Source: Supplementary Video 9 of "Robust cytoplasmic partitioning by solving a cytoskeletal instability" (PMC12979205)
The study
The authors use undiluted cytoplasm from crushed Xenopus laevis frog eggs, which has no cell membranes between its compartments, together with zebrafish and Drosophila embryos and theory, to study how microtubule asters divide cytoplasm into compartments.

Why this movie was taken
It is part of a test of cell-cycle duration. Extract was supplemented with demembranated frog sperm, which induces formation of nuclei. The cycle was slowed with varying amounts of cycloheximide, which blocks translation of cyclin B1; the dose in each panel is not given, nor whether the left panel had any. Two samples are side by side: left, cell-cycle time about 45 min; right, about 175 min. Magenta: lipids (octadecyl rhodamine dye), marking membrane-bound organelles and used to see cytoplasmic compartments. Green: GFP-NLS, a nuclear import marker that labels nuclei. Microtubules are not shown. Spinning-disk confocal imaging of a thin extract layer under oil. The printed clock runs from 0 to 226.86 min. Scale bars 250 µm.

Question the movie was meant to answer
How does the organisation of the lipid and nuclear signals change over time in extracts with different cell-cycle durations?

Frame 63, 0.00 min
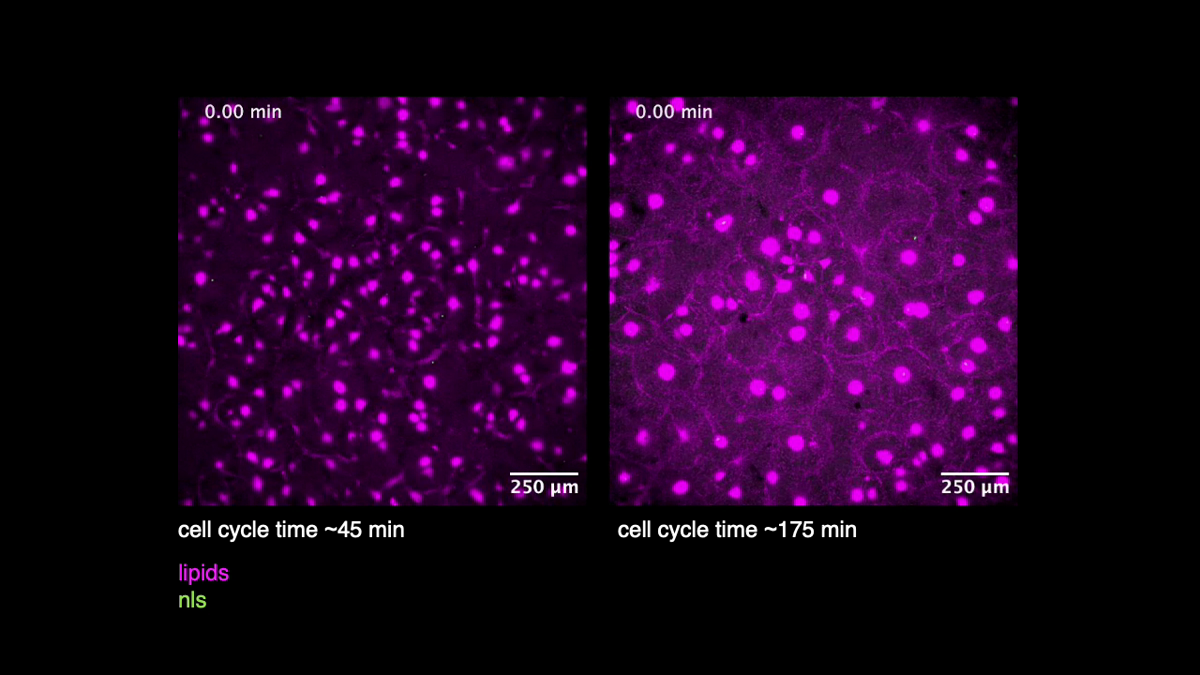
This is cytoplasm from crushed frog eggs that can organise itself without plasma membranes. Sperm supply DNA and centrioles, so nuclei can form and centrosomes can nucleate microtubule asters. In such extracts, interphase asters grow until they meet, while dynein carries membrane organelles inward, so each aster gathers a lipid-rich centre and lipid-poor borders separate neighbours. Rising cyclin B1 then activates Cdk1, which drives mitosis and remodels the asters before the next round. Because cycloheximide slows cyclin B1 synthesis, the experiment asks whether compartments keep their order when interphase lasts much longer and neighbouring asters have more time to interact.

Organelles are already concentrated into many separate foci in both samples, so inward transport has probably begun. The fast extract holds smaller, more crowded foci, roughly 40 µm across; the slow extract has larger, rounder, sparser ones, many 50–70 µm. In the slow extract, faint lipid arcs surround several foci at about 100 µm or more, perhaps membranes at aster peripheries not yet drawn in, though microtubules are unlabelled. GFP-NLS appears only as scattered specks, so few nuclei have visibly accumulated it; nuclei may still be assembling, or the envelopes may be open. The samples therefore start out different, and a single frame cannot fix their cycle phase.

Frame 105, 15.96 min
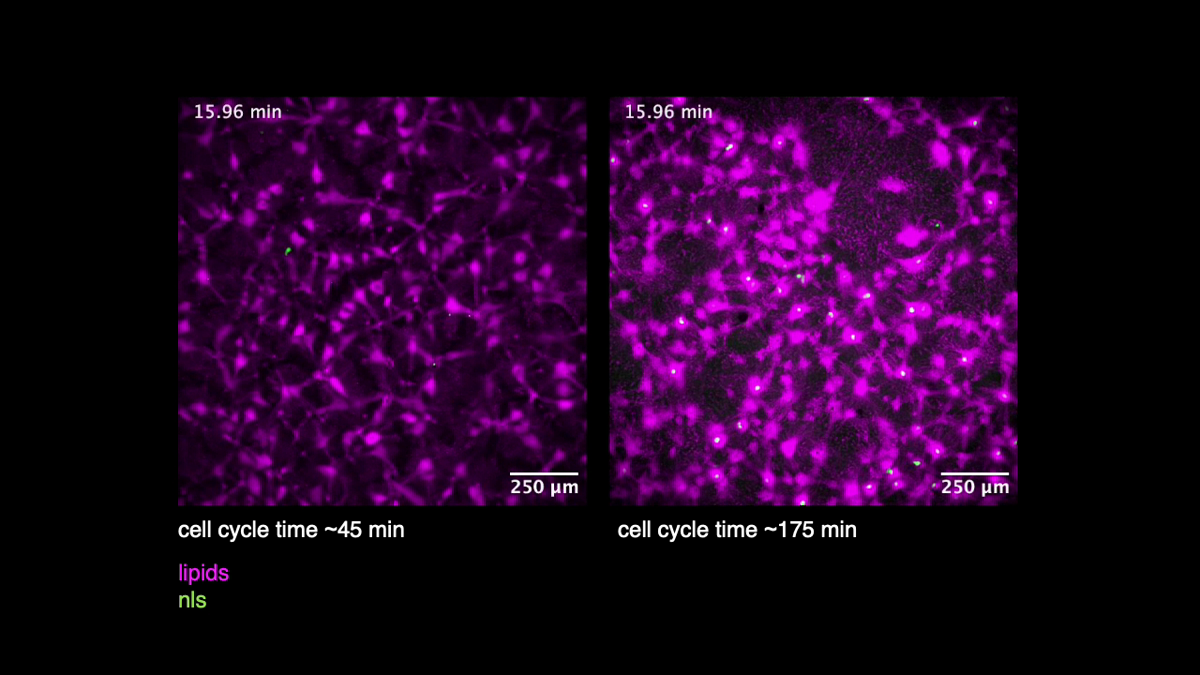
In the slow extract, nuclei are becoming import-competent while the membranes around them reorganise. From about 2–3 min, GFP-NLS builds up as compact points inside many lipid foci, reaching some 35 sites by 8 min and over 40 by 16 min, so closed envelopes with working pores are present and the cytoplasm is probably in interphase.

Over the first 5 min, the lipid arcs sharpen into near-complete rings around the foci. The clearest rings stay at about 100–130 µm radius instead of shrinking; they then thicken, break and gather into clumps, many without visible GFP-NLS, leaving organelle-poor gaps. Membrane at the aster periphery is therefore mostly not drawn to the existing centres. Motors on dense or overlapping microtubules where asters meet may be collecting it into secondary foci; contraction or flow could contribute. By 16 min, the ring-and-centre order is largely replaced by irregular clusters and a large cleared region. Order is lost within about 15 min of the first import, so a very long interphase is not needed to lose it here.

In the fast extract, the foci stay separate but stretch and become linked by lipid strands, suggesting reorganised transport tracks. With almost no GFP-NLS signal there, its cycle phase remains unclear.

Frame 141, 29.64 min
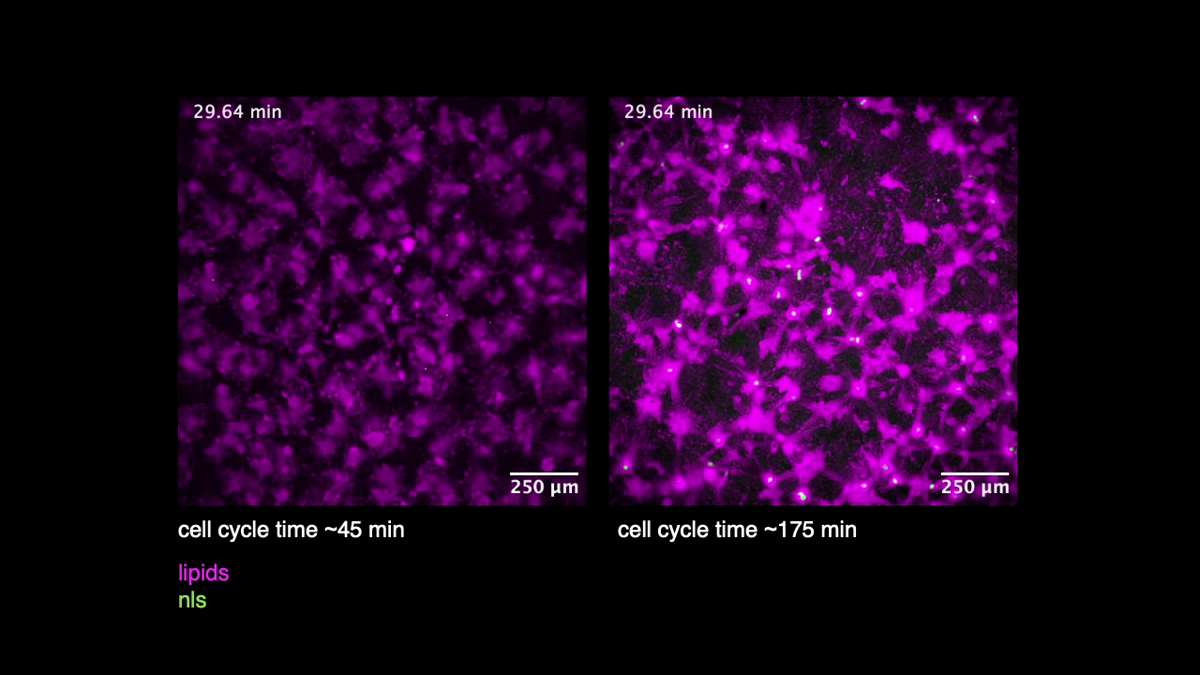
The fast extract dissolves one membrane pattern and builds another, probably by passing through a cell-cycle transition. Its foci and linking strands hold until about 18 min, then loosen; by 23–25 min much of the lipid is spread through the cytoplasm as haze and small puncta. From about 27 min, organelles regather into broader, fuzzy patches with lipid-poor borders. Mitotic Cdk1 activity weakening transport and remodelling asters, followed by regrowth of interphase asters, would explain this sequence. GFP-NLS stays almost absent, so nuclei cannot confirm the phase. Some foci show dark centres before or during dispersal, which could be nuclei or spindles excluding membrane.

The slow extract shows no such reset. GFP-NLS persists in many nuclei, indicating continued interphase, while lipid clumps merge into a coarser network around cleared spaces. Fine streaks radiating from some clumps into these spaces suggest ongoing transport along microtubules, so prolonged interphase is apparently letting irregular compartments coarsen.

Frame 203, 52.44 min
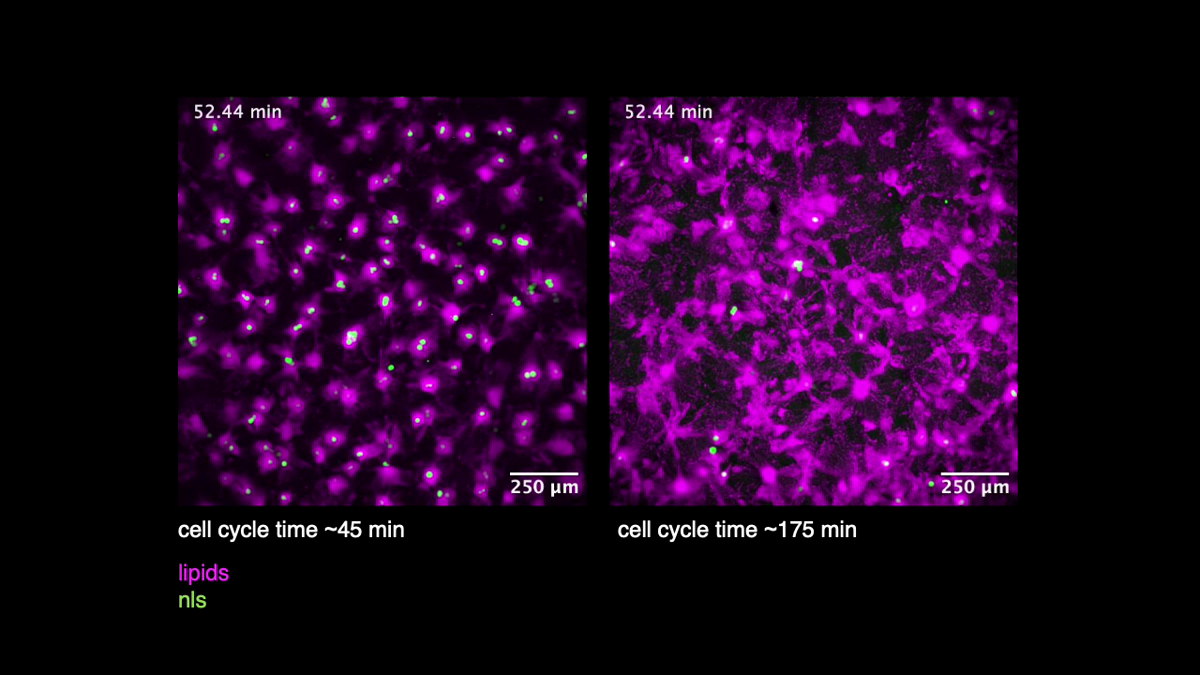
The fast extract has entered a clear interphase and rebuilt ordered compartments. Its fuzzy membrane patches tighten into compact foci by about 36–41 min, roughly 100 µm from their nearest neighbours with lipid-poor borders, as expected if dynein gathers organelles to each aster centre. GFP-NLS follows the start of gathering: faint points appear at about 33–34 min, while the patches are still tightening, then multiply, brighten and enlarge through 52 min, so nuclear envelopes are closed and importing. This order, membranes first and import next, supports the earlier reading of mitotic exit. Many foci hold paired or clustered nuclei, which could be recent daughters or several sperm nuclei sharing a compartment. Thin strands now join some neighbours, but the foci remain distinct.

The slow extract still shows no dispersal and regrowth. Its network becomes more ragged, and lipid puncta partly refill some cleared spaces. GFP-NLS sites fall from about 42 to 25, though a few are larger, some outside dense lipid. Nuclei may have clustered, ruptured, left focus or been masked by lipid.

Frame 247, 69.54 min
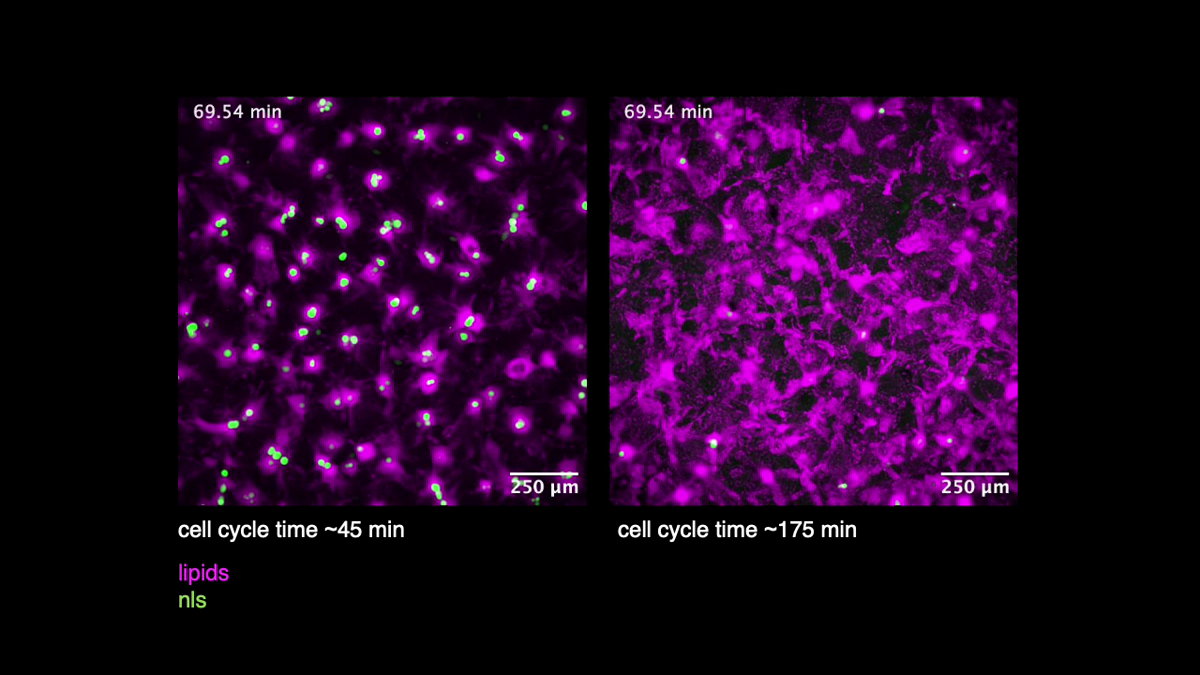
The fast extract is finishing interphase, and its first compartments appear to be entering mitosis. Until about 67 min its nuclei keep importing GFP-NLS and swell. Lipid foci fall from about 100 to 80 and become more widely spaced, while many nuclei gather in pairs or short chains. Some neighbouring compartments are therefore probably merging, perhaps because dynein draws centres together along shared microtubules, although drift out of focus could also remove some foci.

Between about 67 and 69.5 min, two foci lose most of their GFP-NLS and become lipid rings around dark centres, while nuclei elsewhere stay bright. This suggests local nuclear envelope breakdown, with a forming spindle excluding membrane. It strengthens the mitotic reading of the earlier dark centres. About 50 min separate this onset from the start of the previous dispersal, so this cycle is slightly longer than the nominal 45 min.

The slow extract shows no such switch. Its irregular network persists, cleared spaces partly refill with lipid, and GFP-NLS sites fall further, to about 17.

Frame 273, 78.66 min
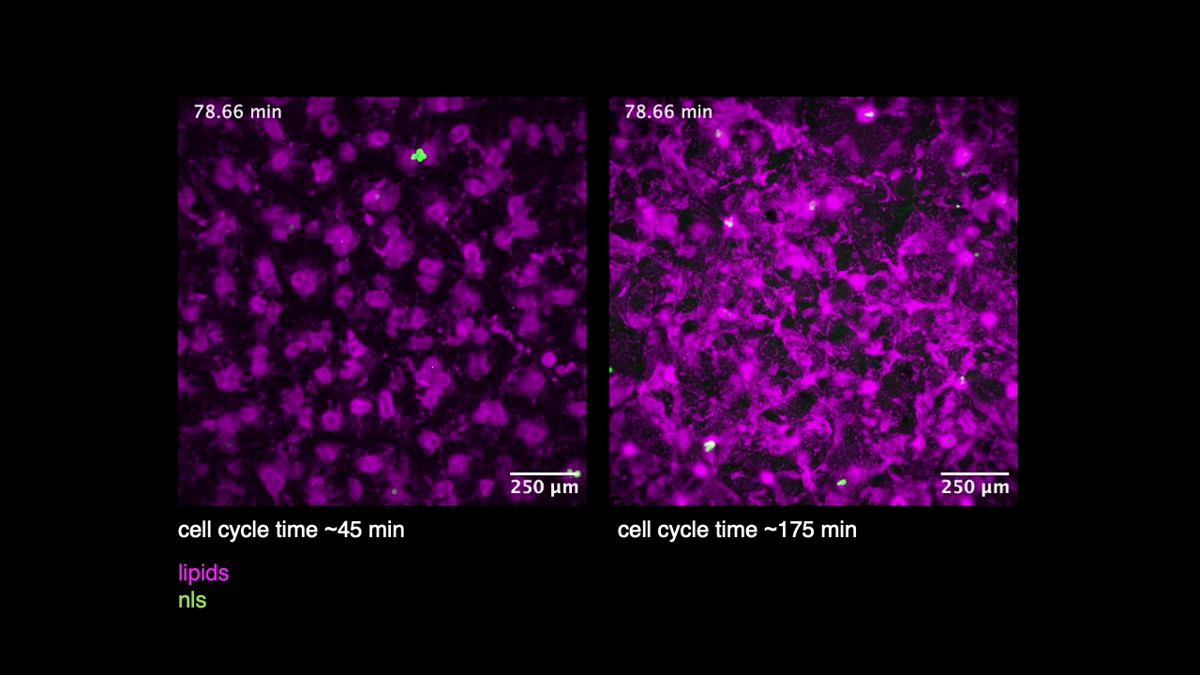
The fast extract enters mitosis as an ordered sweep. The side containing the two leading foci empties first, on average 1–3 min before the rest; GFP-NLS then vanishes compartment by compartment, most individual nuclei emptying within a minute or two. By 77.5 min mainly an inner arc of nuclei stays loaded, and by 78.7 min little more than one bright cluster remains. In other frog extracts, Cdk1 activation spreads as trigger waves at about 54 µm/min (PMC7755385). Here most nuclei across a field about 1.5 mm wide empty within some 8 min, too fast for one such wave to cross it. Graded local timing, several sources or a faster sweep wave fit better, and neighbouring compartments also scatter in time.

As nuclei empty, their compact lipid foci loosen into broader, dimmer patches with dark round or slot-shaped centres, probably spindles excluding membrane. Dynein-driven gathering has probably weakened as long interphase microtubules shorten, and beaded lipid fragments appear between patches. The patches nevertheless stay separate, so compartment positions largely survive mitotic entry.

The slow extract keeps its irregular network and sparse GFP-NLS-positive nuclei, consistent with continued interphase.

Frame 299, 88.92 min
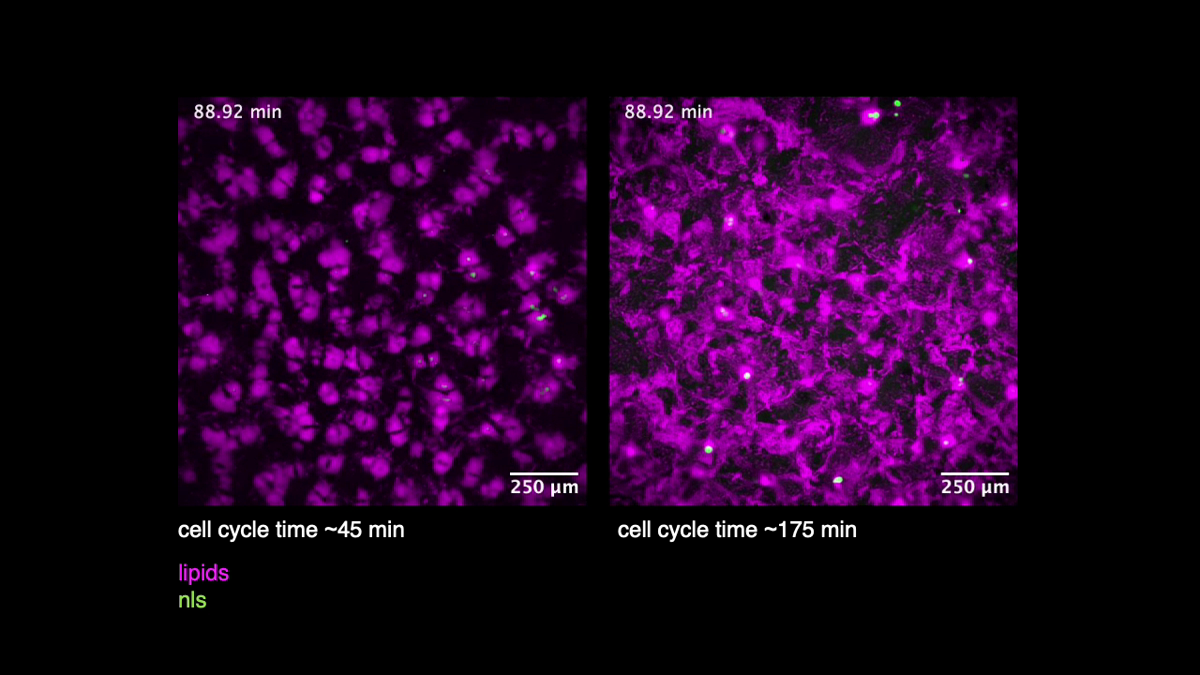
The fast extract completes mitotic entry and then begins to exit, with many lipid patches splitting into lobes. The last GFP-NLS-loaded nuclei empty by about 79.8 min, and the patches stay dim and fuzzy until about 83 min. From about 84–87 min, membrane condenses into brighter lobes, often paired across a narrow dark cleft, while the beaded fragments between compartments become sparser. Falling Cdk1 activity probably lets sister asters grow from separated spindle poles, with dynein gathering organelles to each. In a companion recording with labelled microtubules, such lobes do sit over sister asters from bipolar and multipolar spindles, and the cleft lies between them. A cleft therefore marks separated poles but need not be a lasting compartment border.

From 86.6 min, tiny GFP-NLS points appear mainly in one region, some in pairs, so import is restarting there first and mitotic exit is also staggered across the extract. Lipid again reorganises before import returns, as after the previous dispersal.

The slow extract shows no division or reset. Its irregular network persists with some 20 compact GFP-NLS sites, which are slightly brighter in total than ten minutes earlier, consistent with continued interphase.

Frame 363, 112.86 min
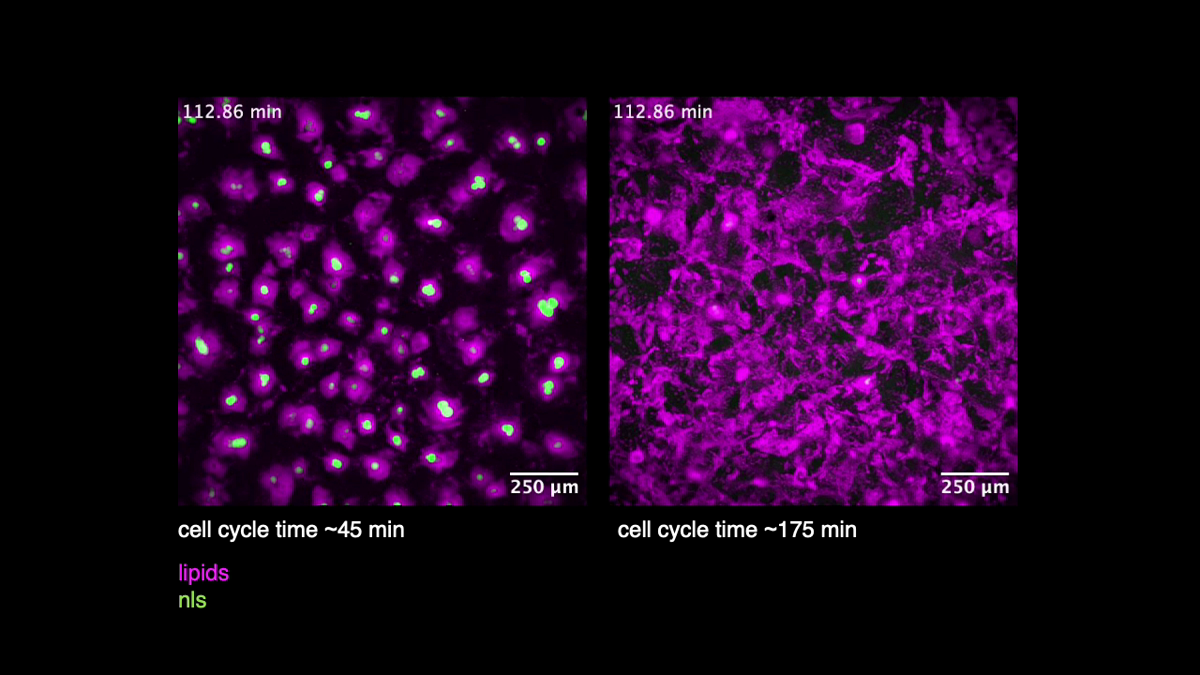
The fast extract rebuilds ordered interphase compartments for a second time. Nuclear import spreads outward from the region that restarted first, the far side lagging by about 5–7 min, and by about 100 min GFP-NLS marks most compartments. The nuclei then keep swelling, and several sit in pairs or clusters. Meanwhile the cleft lobes round up into foci roughly 150 µm apart with wide lipid-poor borders, consistent with asters gathering membrane inward. Foci return to about 80, as before mitosis, so most sister lobes rejoin or merge with neighbours instead of founding new compartments.

The slow extract begins to change state at its edges, probably an early, local mitotic entry. From about 100–105 min near one corner and 107–110 min along another edge, flaky membrane rounds into smooth vesicles, worms and beads. A bright nuclear cluster near the first of these regions dims and empties between about 102 and 108 min as the lipid around it becomes a smooth round body, as expected if its envelopes break down and microtubule-based transport weakens. The interior keeps its irregular network. GFP-NLS sites fall from about 20 to five; several interior nuclei vanish by about 104 min without such local rounding, so drift out of focus, rupture or failing import must explain part of the loss.

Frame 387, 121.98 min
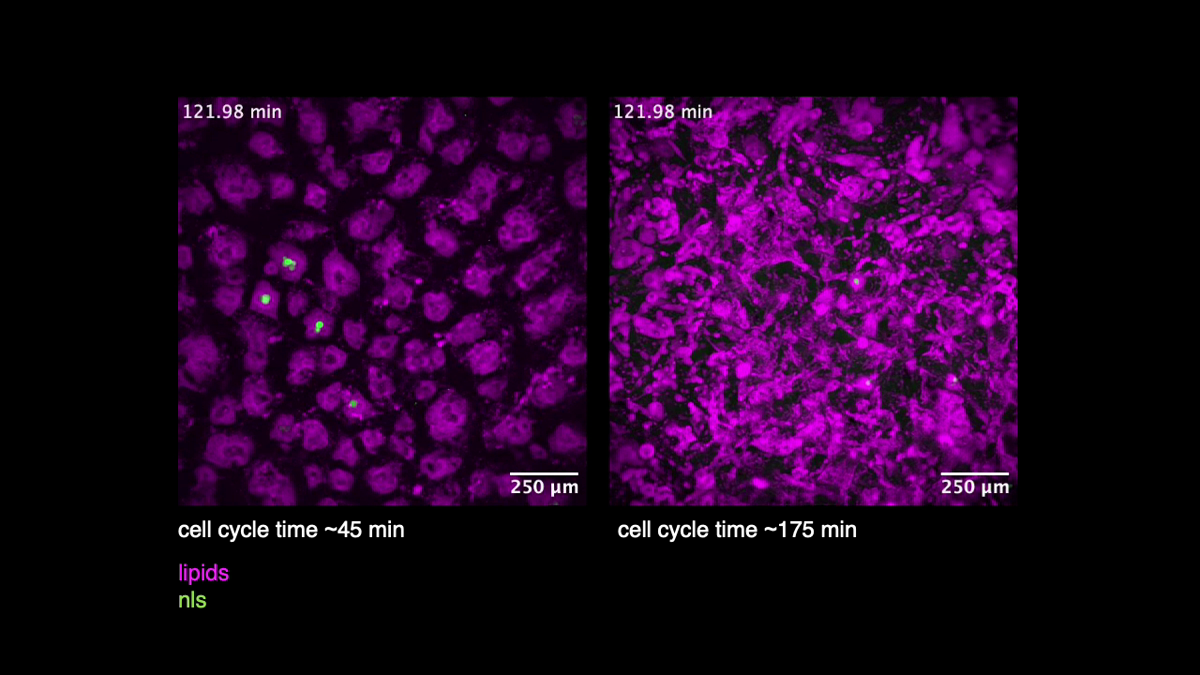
The fast extract enters mitosis again, roughly 45 min after the previous entry, so its oscillator is keeping time. Nuclei stay loaded until about 115 min. From about 117 min, envelope breakdown sweeps from one side of the field, the same side as before, with a few scattered early compartments, and by 122 min only about four GFP-NLS-positive sites remain on the opposite side. One large nuclear cluster blurs and then empties within about 2 min, as expected when envelopes rupture and GFP-NLS diffuses away. The sweep is quicker than last time, most nuclei emptying within about 5 min instead of 8, perhaps because neighbouring compartments are better synchronised. Foci loosen into broad patches with dark centres, probably spindles, but keep their spacing.

In the slow extract, the rounding of membrane that began at the edges advances inward: by 122 min much of the outer field has become clumps, rings, worms and puncta, while the interior keeps its flaky network. Three faint GFP-NLS points remain, in the interior and toward the last side to change, and two others go out as the front reaches them. This spatial match favours a staggered mitotic entry, with Cdk1 weakening microtubule-based transport, over coarsening or flow, though few nuclei are left to confirm it.

